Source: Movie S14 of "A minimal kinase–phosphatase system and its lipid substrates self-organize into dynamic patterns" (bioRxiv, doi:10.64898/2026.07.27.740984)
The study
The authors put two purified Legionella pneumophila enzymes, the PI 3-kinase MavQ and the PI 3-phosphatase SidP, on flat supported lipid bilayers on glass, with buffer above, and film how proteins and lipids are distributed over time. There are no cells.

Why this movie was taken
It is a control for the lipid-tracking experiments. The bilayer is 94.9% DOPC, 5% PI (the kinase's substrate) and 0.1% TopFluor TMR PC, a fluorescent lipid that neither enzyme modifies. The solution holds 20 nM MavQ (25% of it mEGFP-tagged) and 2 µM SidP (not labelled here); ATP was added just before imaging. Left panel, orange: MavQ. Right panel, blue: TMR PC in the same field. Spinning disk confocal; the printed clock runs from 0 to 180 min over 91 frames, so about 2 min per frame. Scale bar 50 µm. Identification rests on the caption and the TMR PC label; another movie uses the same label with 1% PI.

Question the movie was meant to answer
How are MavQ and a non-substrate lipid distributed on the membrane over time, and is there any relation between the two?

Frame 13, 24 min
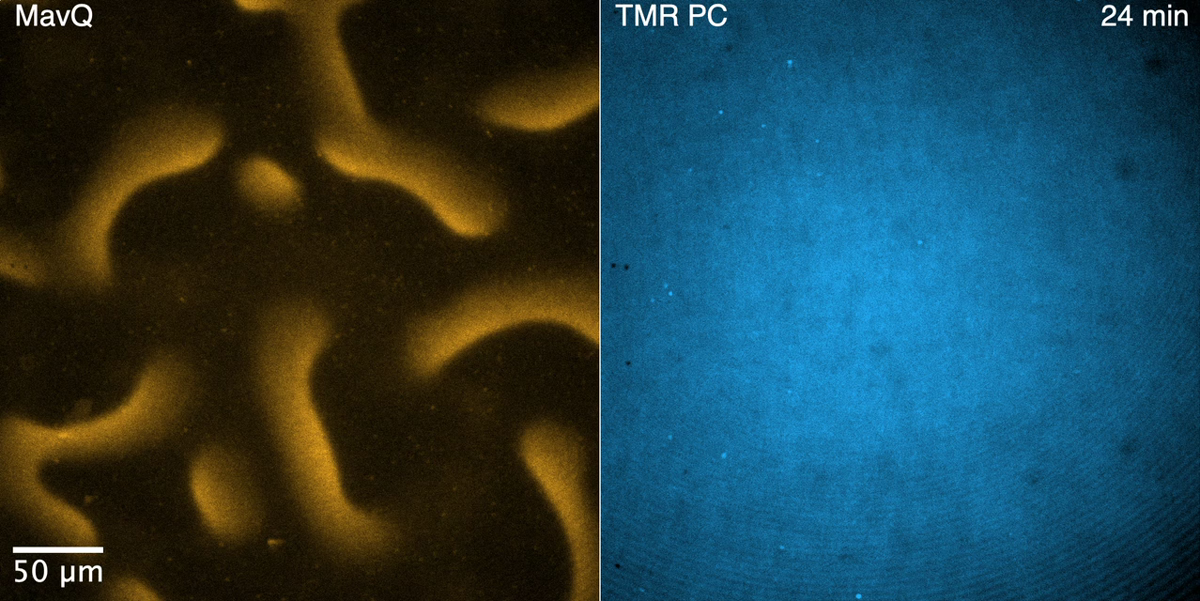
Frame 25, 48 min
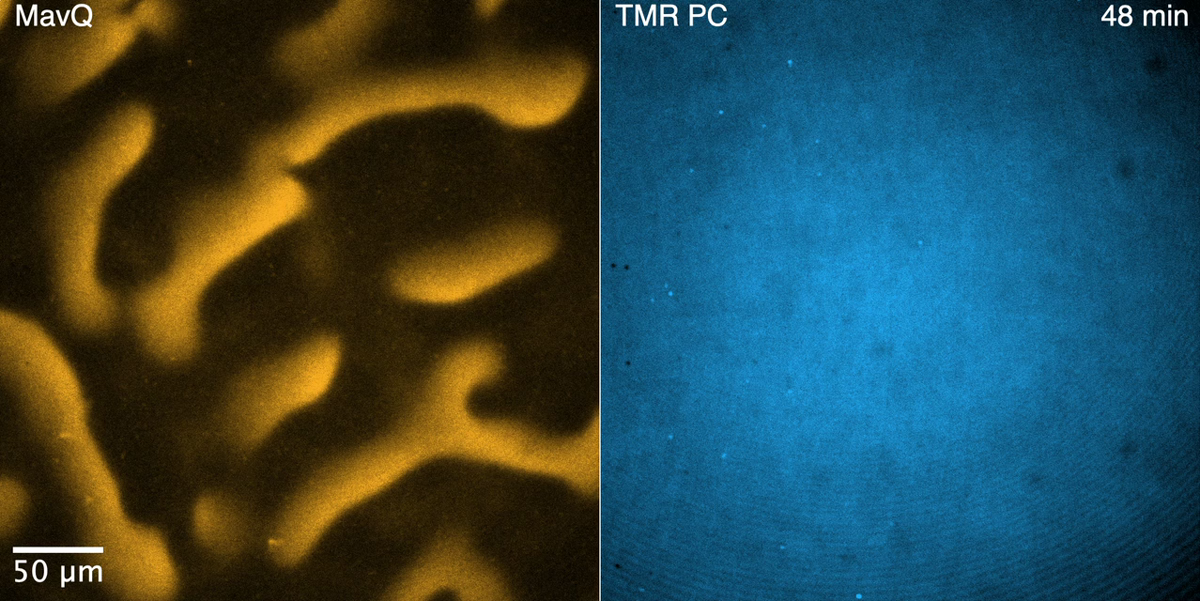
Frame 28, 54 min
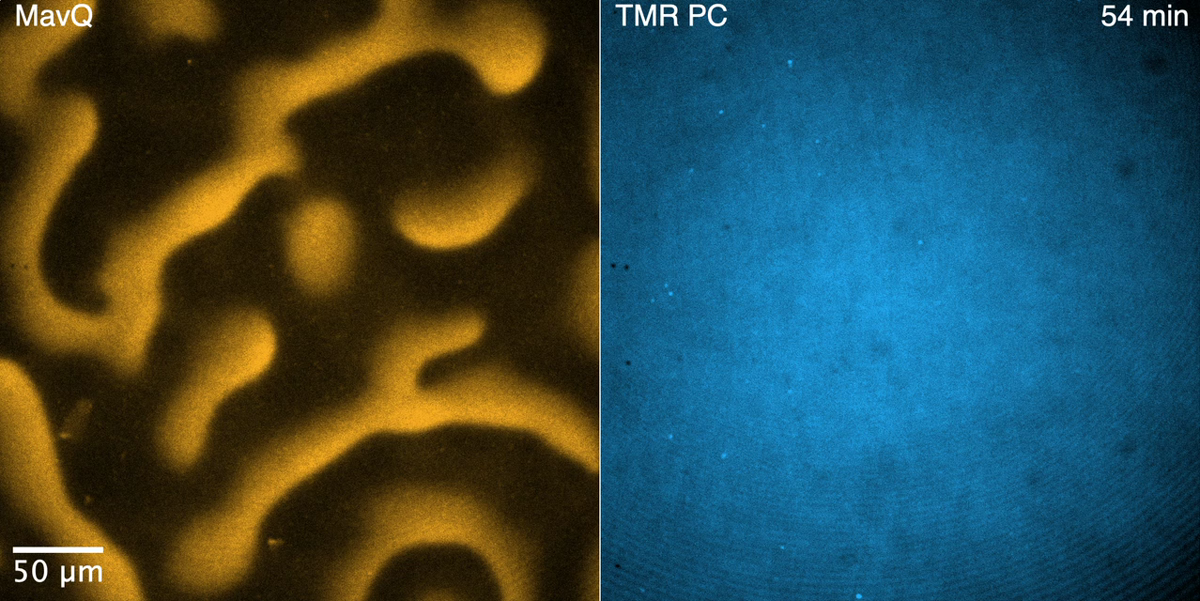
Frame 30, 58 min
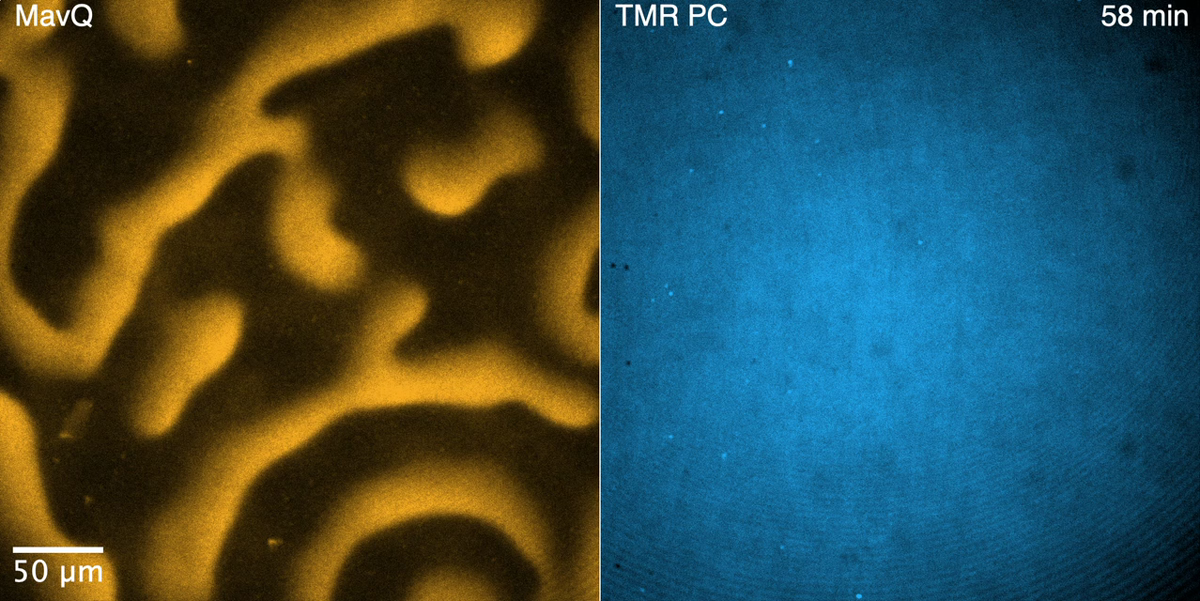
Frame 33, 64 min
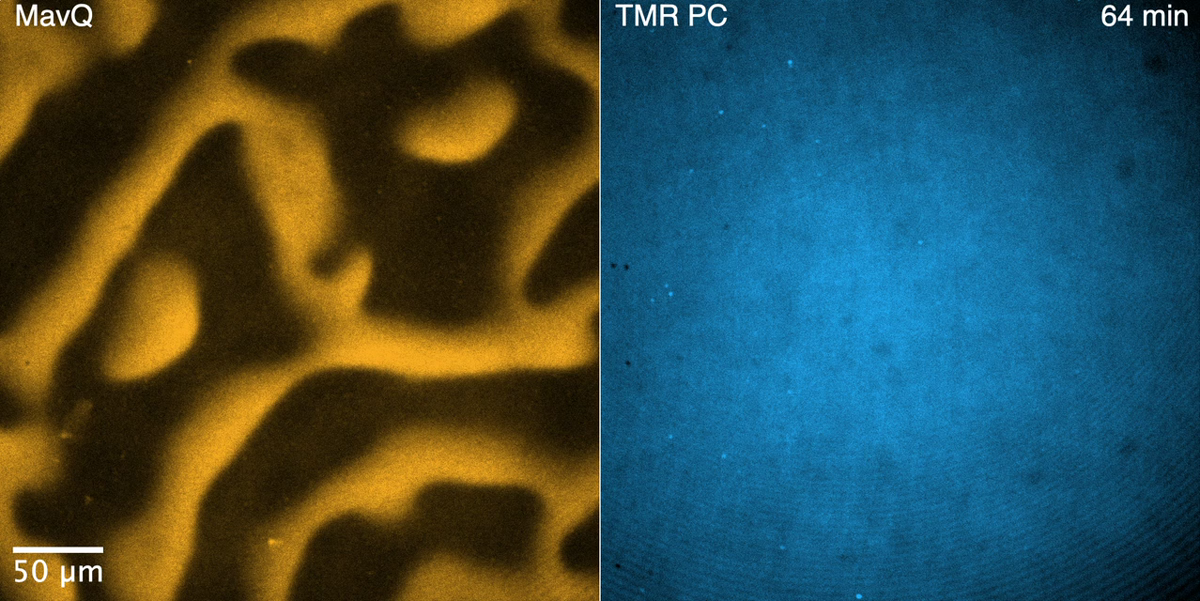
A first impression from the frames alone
A lipid that neither enzyme modifies is weakly and reversibly depleted under MavQ. TMR PC forms a faint negative copy of the MavQ pattern once uneven illumination is divided out. The dip is about 1% under the first patches, about 4% under mature bands and 4-5% under late domains, and the signal recovers where MavQ clears. The dip has the opposite sign to bleed-through, keeps step with MavQ to within a frame, and shows no piled-up lipid rim ahead of the fronts. The protein-lipid cycle therefore affects bulk membrane composition, or the dye's brightness, without any chemistry on that lipid.

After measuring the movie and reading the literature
Protein patches dim an unrelated membrane dye lipid
Where the bacterial kinase gathers on an artificial membrane, a fluorescent lipid it does not modify becomes a few per cent dimmer and recovers when the protein leaves, an effect the authors already report as weak general lipid exclusion.

What could not be tested comes first: intensity alone cannot tell fewer lipid molecules from dimmer ones, and no movie examined separates the enzyme cycle from mere protein binding.

MavQ and SidP turn a plain bilayer into moving bands of bound protein. The fluorescent lipid in this control, TMR PC, is a substrate for neither enzyme. By eye it looks uniform; once illumination is divided out it carries a faint negative copy of the MavQ pattern.

The observation holds. The dip is 1.5% under the first patches, 3.9% under bands at frame 21 and about 5% under late domains, against a shifted-mask scatter of 0.2-0.5% up to frame 44 and 1.35% by frame 91. It is negative in 84 of 84 frames from frame 8. Frame differences, which need no flat field, agree, and an implanted signal was recovered. The lipid signal returns within two frames where MavQ clears.

It repeats in 4 of 5 other movies: TMR PC at 1% PI, ATTO 647N PE at 5% and 1%, and TMR PI at 5%. The fifth, TMR PI at 1%, brightens by up to 13%, so the measurement can report enrichment and MavQ does not simply extinguish TMR.

Two parts of the first reader's account need narrowing. 'In step to within a frame' is true, but inside that frame the dip trails MavQ by about 30 s, and at equal MavQ brightness it is deeper where MavQ is falling in 37 of 37 frames. Across six movies the delay runs from 4 to 51 s, with S12 not distinguishable from zero. Channel order, trailing SidP or lipid relaxation could each cause it; none was tested. 'No piled-up rim' holds only for rims of about 0.5%; a 0.1-0.3% excess is present in several movies and may just reflect the delay.

The best explanation is weak general exclusion of lipid by a crowded protein layer (inferred). Two different dyes argue against dye-specific quenching, and bleed-through has the wrong sign. Display scaling is unknown, so 5% of grey is not 5% of lipid. Hence 'partly supported'.

The preprint already says exclusion 'was not substrate specific', cites this movie and plots it in Fig. 3D, with counterparts in 3E, 3G and 3H. Its heat maps are percentile-scaled, so they give no size. MinDE waves were already known to displace unrelated membrane-bound proteins (PMC6158289). What is added is a size, a dose relation that is steady in 3 of 5 dip movies, and an unexplained delay.

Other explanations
(1) Dye dimming under protein (quenching, environment, dye orientation), about 18% as the main cause. For: no lifetime data. Against: similar size with TMR and ATTO 647N; TMR PI brightens in S16 (1 of 1 movie); mEGFP-to-TMR FRET would brighten TMR (established spectroscopy). A small dimming hidden under true PI enrichment is not excluded.
(2) Optical effect of a protein layer (refractive index, focus), about 5%: could act on any dye; S16 shows it is not the sole effect.
(3) Bleed-through: wrong sign. Over-subtraction of it: no such step in the Methods passage read, under 2%.
(4) Illumination, compression or flat-field artefact: rejected; survives differencing, mirrored, shifted and time-shifted nulls, and a spike-in.
(5) Bleaching or permanent lipid loss: rejected; recovers in two frames.
For the delay only: a channel-order offset would mimic it and also a small rim. One fixed offset does not fit 4-51 s across movies, but per-movie protocols are unknown. Trailing SidP or slow lipid relaxation are alternatives; SidP is not labelled here.

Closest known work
PMC13483921 (the source preprint; opened, abstract-only record; its text read through the supplement PDF): same observation, same main interpretation. Nearest other paper opened: PMC6158289 (Ramm 2018, passages read): MinDE waves give anticorrelated waves of unrelated peripheral and lipid-anchored proteins; same non-specific reversible principle, but the cargo is protein or DNA rather than a bare lipid, and lipid-anchored streptavidin amasses in MinDE minima. The preprint also cites Shih 2019 (Biophys J) and Ramm 2021 (Nature Physics); my searches did not return them and they were not read. PMC7986748: title and abstract only, MinDE membrane deformation. Left as new: only a size, a dose relation and a within-frame delay, in uncalibrated grey.

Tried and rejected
Withdrawn from my first report: 'no rim' and 'delay not resolvable'. Rim test with spike-in: excess ahead of advancing fronts S14 +0.17 (CI includes 0), S15 +0.09, S18 +0.26, S12 +0.25, S19 +0.12 (CI touches 0), S16 -0.61. Since a pure delay would produce the same sign, it is not claimed as piled-up lipid. Withdrawn: a general 'linear, constant slope' claim; epoch means are steady in S14, S18 and S19 (3 of 5 dip movies), drift in S15 and fall in S12; display scaling might contribute. Temporal-mean flat-field alone leaves large illumination drifts. Display-offset estimate inconsistent (91 to 947 grey). Early TMR PI enrichment in S12 (frame 5, +0.5%) rejected: MavQ contrast there is the illumination profile and difference correlation is 0.04. The delay falls with epoch in S12 (24, 12, -4 s).

